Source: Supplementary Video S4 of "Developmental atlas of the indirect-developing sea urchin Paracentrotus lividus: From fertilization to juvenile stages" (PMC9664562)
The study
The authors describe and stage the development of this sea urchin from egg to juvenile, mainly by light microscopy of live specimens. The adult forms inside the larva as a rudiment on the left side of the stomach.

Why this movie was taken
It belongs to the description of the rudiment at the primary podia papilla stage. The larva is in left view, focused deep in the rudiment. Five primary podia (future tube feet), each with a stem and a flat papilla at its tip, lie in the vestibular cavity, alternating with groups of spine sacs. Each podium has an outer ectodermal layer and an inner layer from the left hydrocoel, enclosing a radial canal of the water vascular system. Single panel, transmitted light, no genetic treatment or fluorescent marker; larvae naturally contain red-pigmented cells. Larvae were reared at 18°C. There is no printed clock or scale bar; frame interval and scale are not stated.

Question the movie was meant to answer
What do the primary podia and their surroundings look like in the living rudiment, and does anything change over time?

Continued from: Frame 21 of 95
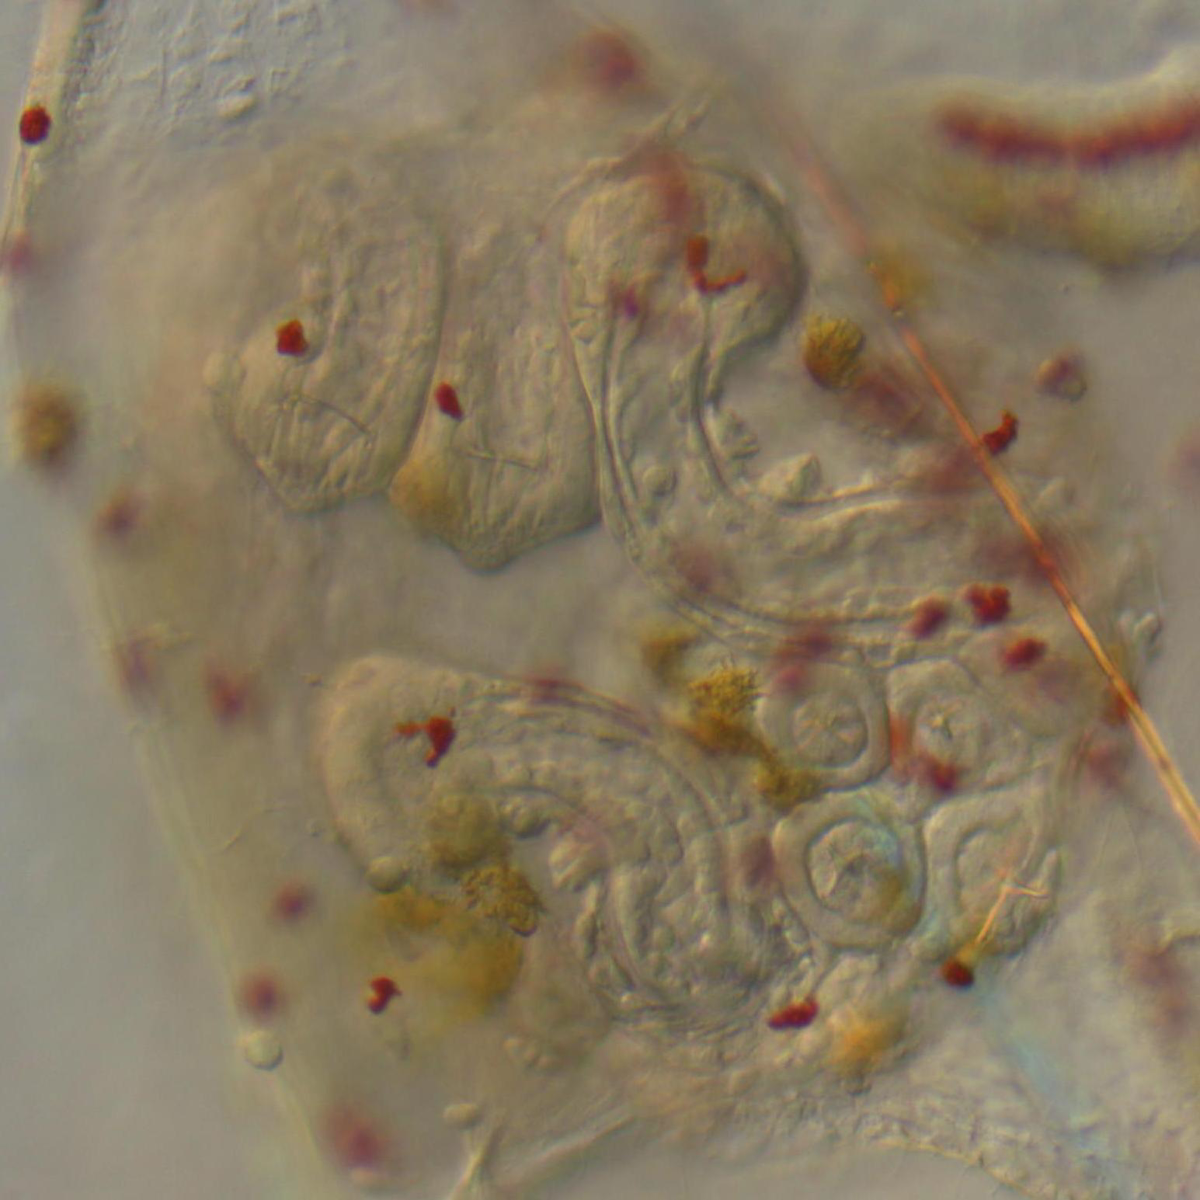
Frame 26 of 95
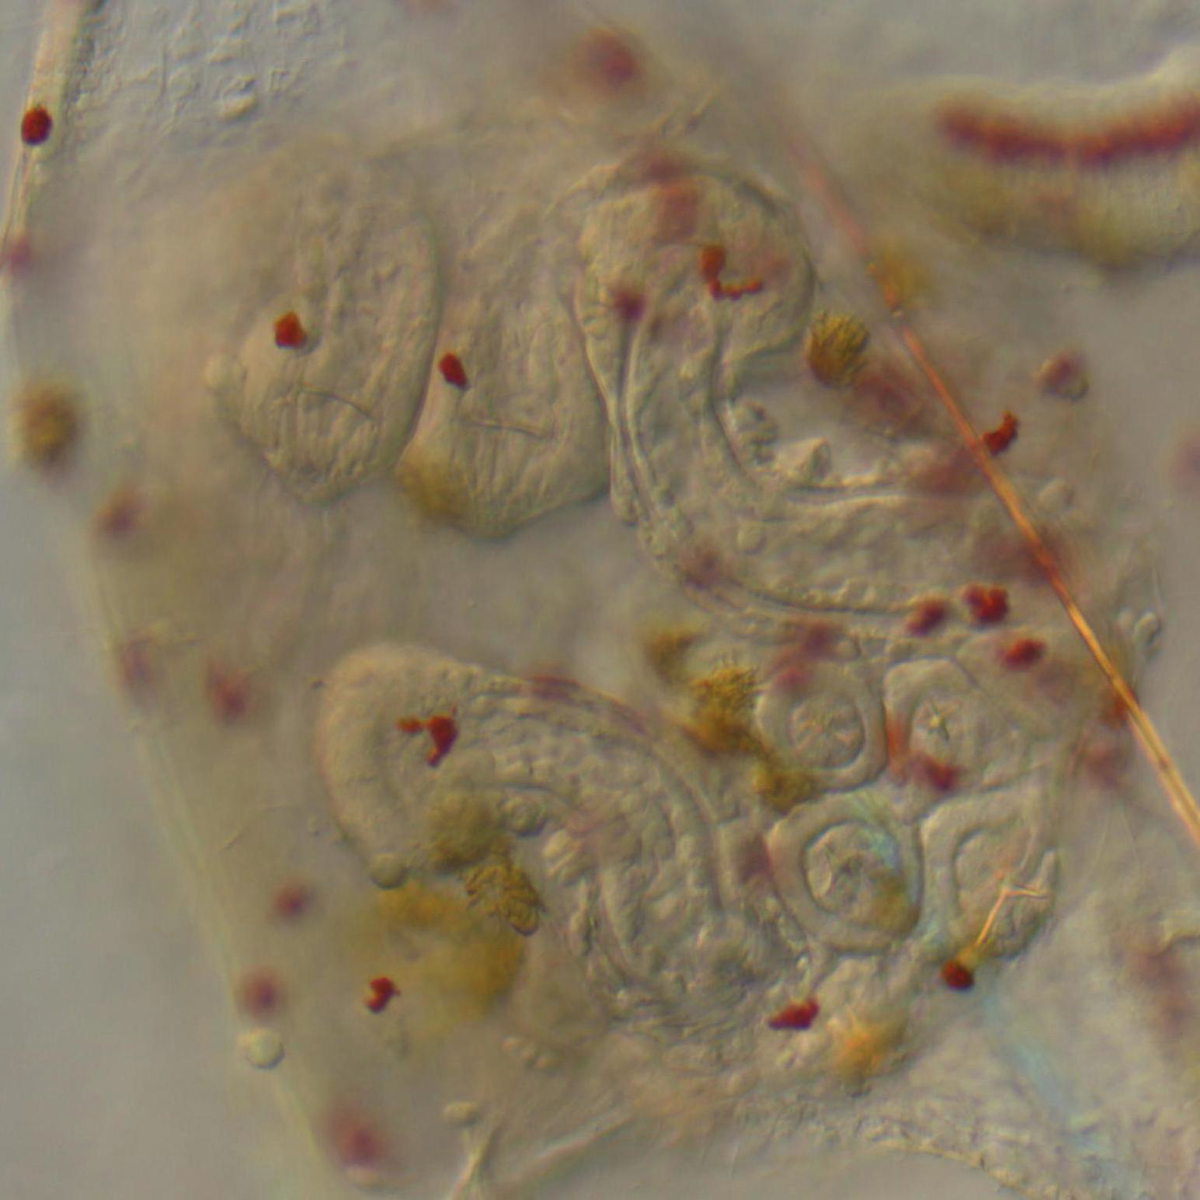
Fluid in the bent podium is probably being driven toward the base again as the podium draws in. The small round body in its canal, nearly stalled before, now travels around the bend into the proximal stem, unevenly and with its largest step at the end. It goes several times further than the nearby walls, which strengthens the case for a free coelomocyte carried by flow, though none of the surrounding fluid is visible. Meanwhile the rounded end and distal stem shift away from the neighbour and slightly back toward the base, while the stem's proximal pigment cell barely moves. Contraction of the distal lining could shorten the podium and displace fluid together.

The neighbour retreats steadily, its tip, spicules and pigment cell still moving as a unit, and its papilla becomes blunter. The leftmost podium withdraws much less, so the two are no longer in step, which argues for largely separate muscle control. The spine sacs hold their positions, and the curled podium only pushes slightly outward.

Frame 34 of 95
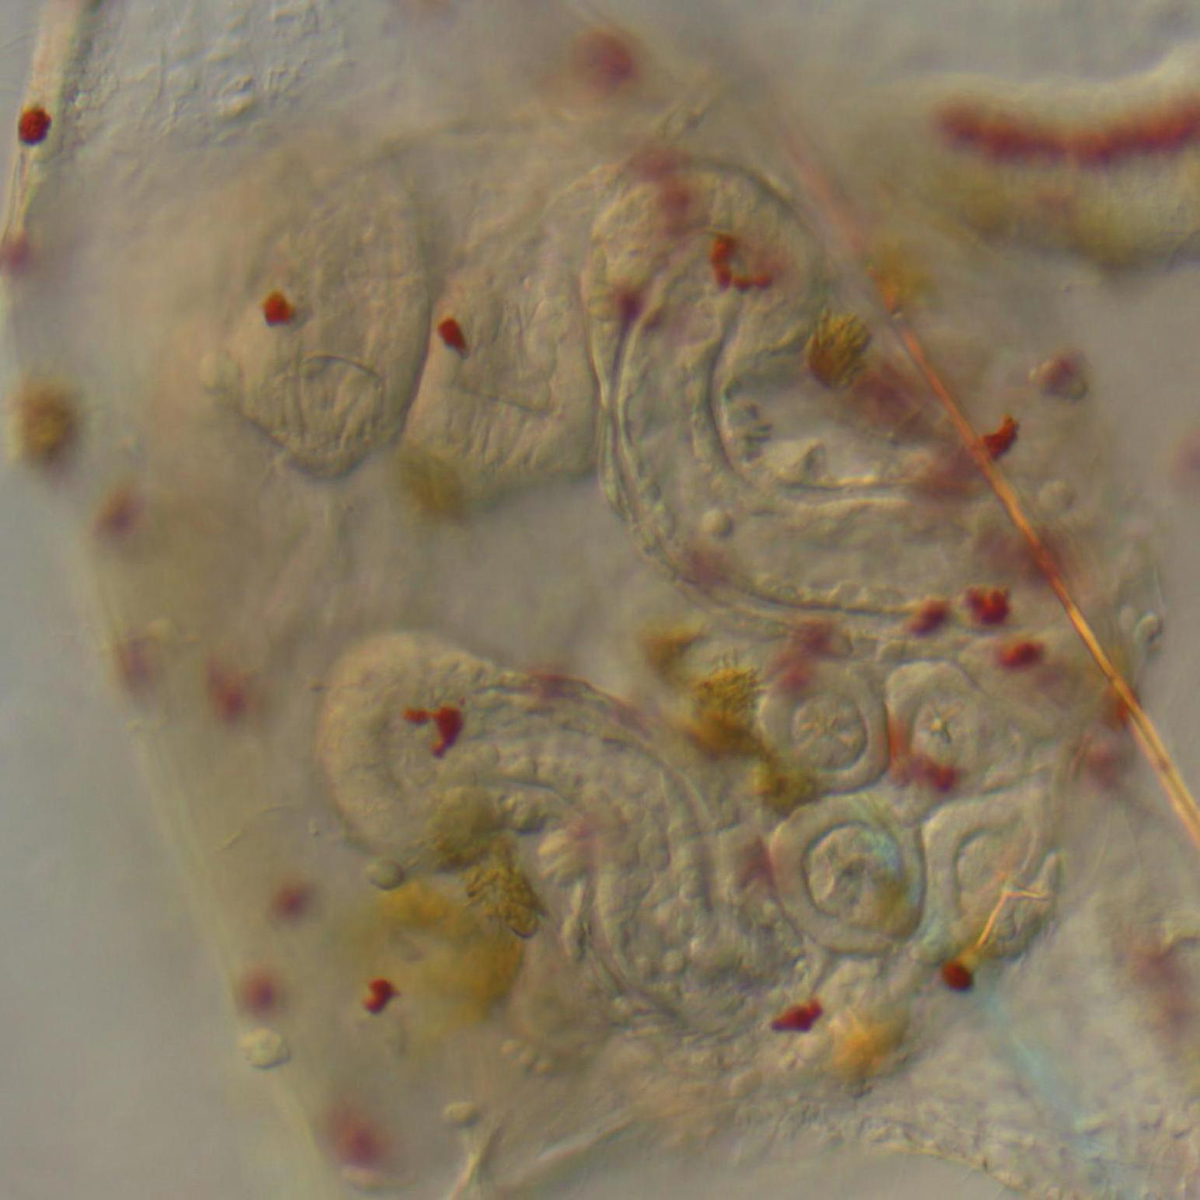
The neighbouring podium keeps shortening at a steady pace. Its tip, spicules and pigment cell retreat by about the same amount, so the end still moves as a unit, although its fading detail suggests it is also tilting out of focus. The leftmost podium now withdraws again, less far, and its pigment cell shifts slightly sideways. The fine straight line across its tip bows into an arch, the change expected if a ring at the end of the podium is starting to turn toward an end-on view.

In the bent podium, the small round body first runs still further toward the base, then turns back to the bend and hesitates there, stepping back and forth. The stem's pigment cell and inner-bend wall barely move, so these quick reversals further support a free coelomocyte in sloshing fluid. The outer wall bows slightly toward the retreating neighbour while the rounded end shifts the other way. Probably the neighbour's withdrawal frees room, and fluid entering the middle of the stem fills it; fluid transfer between canals remains unproven. The curled podium's end bulges only slightly, and the spine sacs stay still.

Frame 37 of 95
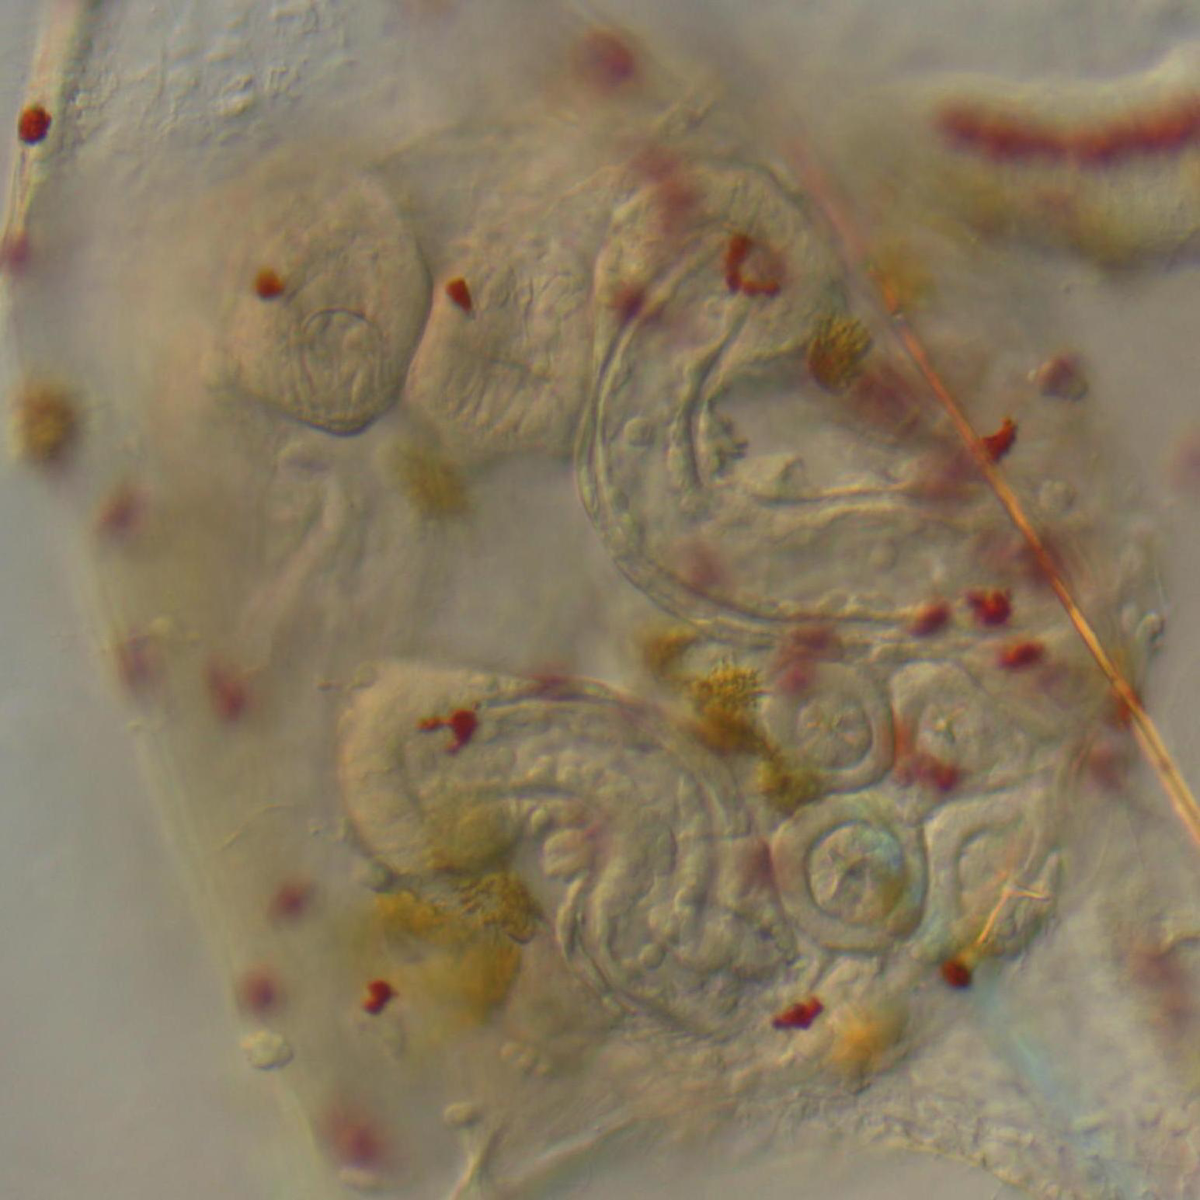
The bent podium is lengthening as fluid apparently enters it, while the other three draw back. The round body in its canal travels at a nearly steady pace around the bend toward the rounded end, several times further than the nearby walls. Tip and base stay about as far apart as before, but the stem between them loops out further toward the neighbour, and the inner tube's outer wall grows by roughly 7% between the same pigment cells. The stem is therefore probably extending under fluid pressure and buckling outward because its ends stay in place. Fluid leaving the three withdrawing podia could be the source through the shared water vascular system, but local muscle relaxation could also draw it in.

The curled podium has reversed: its end draws back toward the spine sacs while folds of its inner layer crowd near the base, so slack gained by shortening is probably stored there. The leftmost podium's tip retreats faster than its pigment cell, and the arch across its tip closes toward a ring, so it is turning end-on as well as withdrawing. Its neighbour draws back largely as a unit. The spine sacs and larval rod barely shift.

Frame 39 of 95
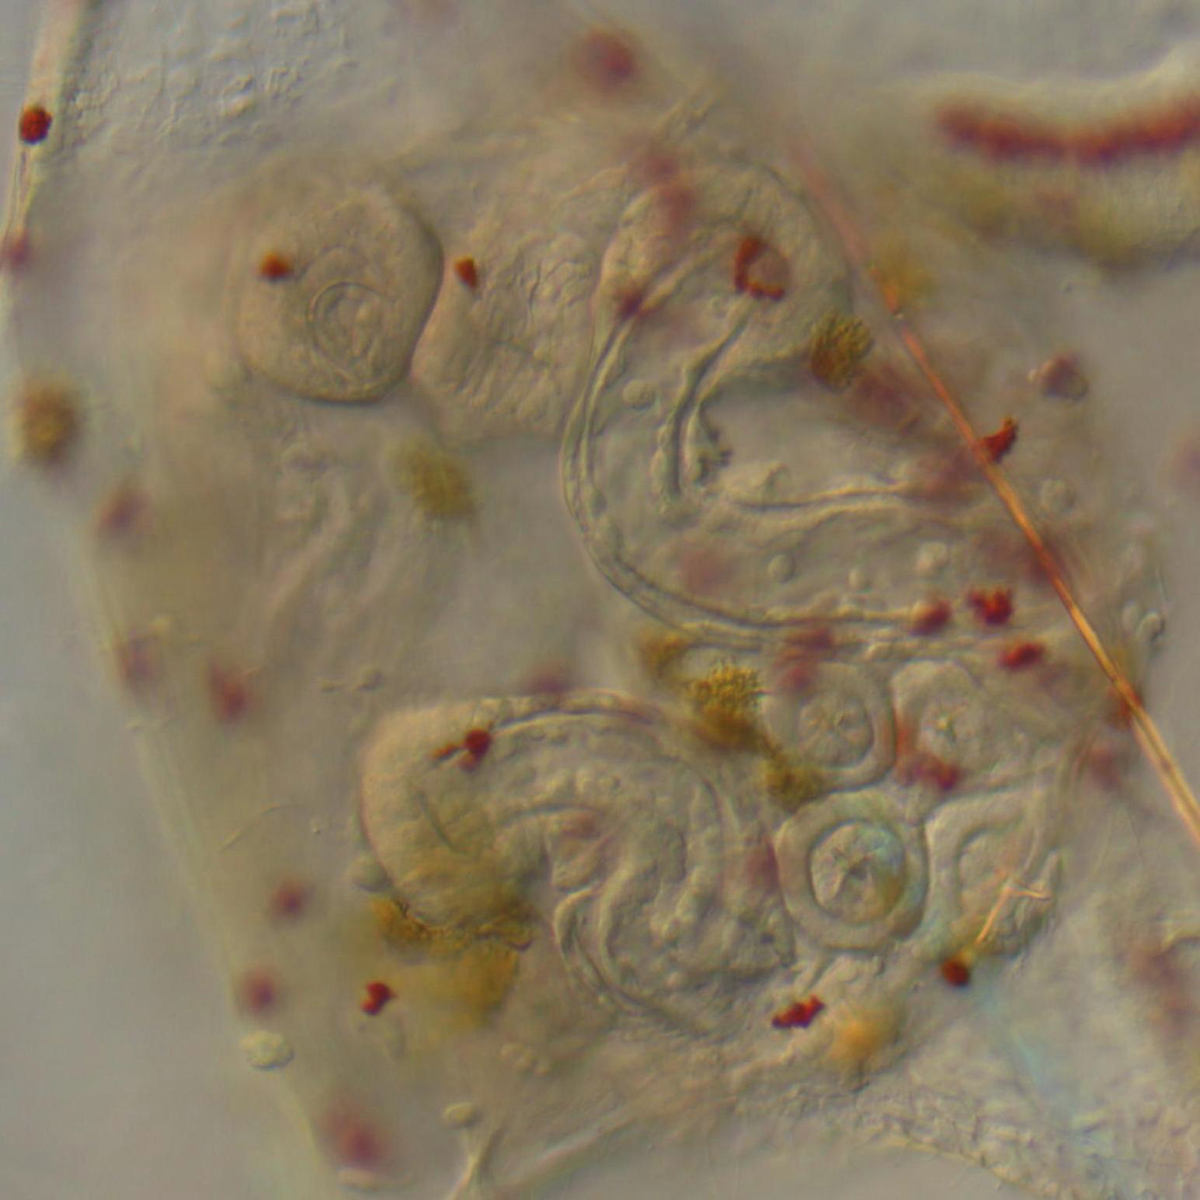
Fluid is probably still entering the bent podium, and its stem keeps lengthening. The round body in its canal continues toward the rounded end while the nearby walls shift mainly sideways. Several more small round bodies now stand out in the wider proximal stem. These are probably coelomocytes carried in from the base, which strengthens the case for bulk flow, although some may simply have come into focus. The mid-stem bows further toward the neighbour while tip and base stay put, so the wall between them must be longer, by about another 5%. The canal does not clearly widen, so the added fluid seems to go into length.

The leftmost podium has turned almost end-on: its profile is now a disc, and the line that crossed its tip has opened into concentric rings. Tilting therefore accounts for much of its rapid apparent withdrawal. The ring may be the rim of the inner tube's end or a developing skeletal ring; in another sea urchin such rings form at podial tips before metamorphosis (PMC4055376). In the curled podium, the pigment cell now retreats about as far as the end, so the end is drawn in more as a unit. The spine sacs barely move. Fluid transfer between podia fits this pattern, but the connecting canals are not visible.

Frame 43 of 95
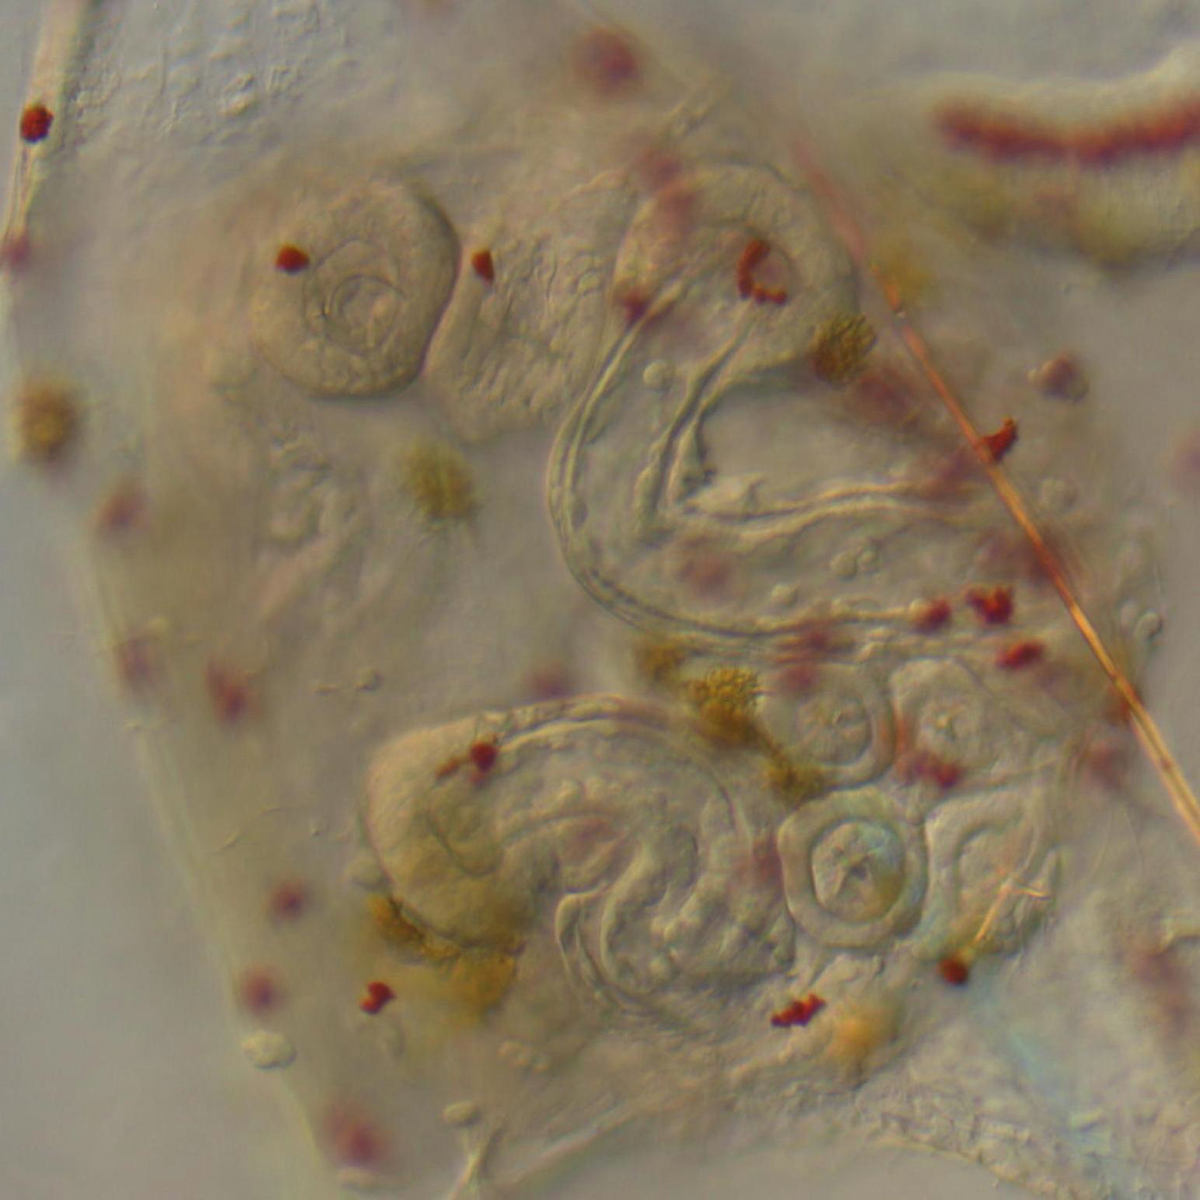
The bent podium is still lengthening, although flow past the round body in its canal is running out. The body drifts toward the rounded end in shrinking steps until it nearly stops, and part of this small travel matches the distal walls swinging the same way. The mid-stem's outer wall bows further out and lengthens by roughly another 6% between tip and base, while the inner wall folds into a tighter corner. Extension between fixed ends would give this sharper loop, and uneven contraction of the lining may shape the corner. The bodies in the proximal stem have rearranged, but too ambiguously to reveal flow there.

The leftmost podium and its neighbour move in step again, each shifting with its pigment cell. The leftmost keeps its nested rings, as if still seen down its axis. The curled podium draws in slightly, and a loop of its inner layer stands out near the tip, which fits buckling as slack builds up. The spine sacs barely move.

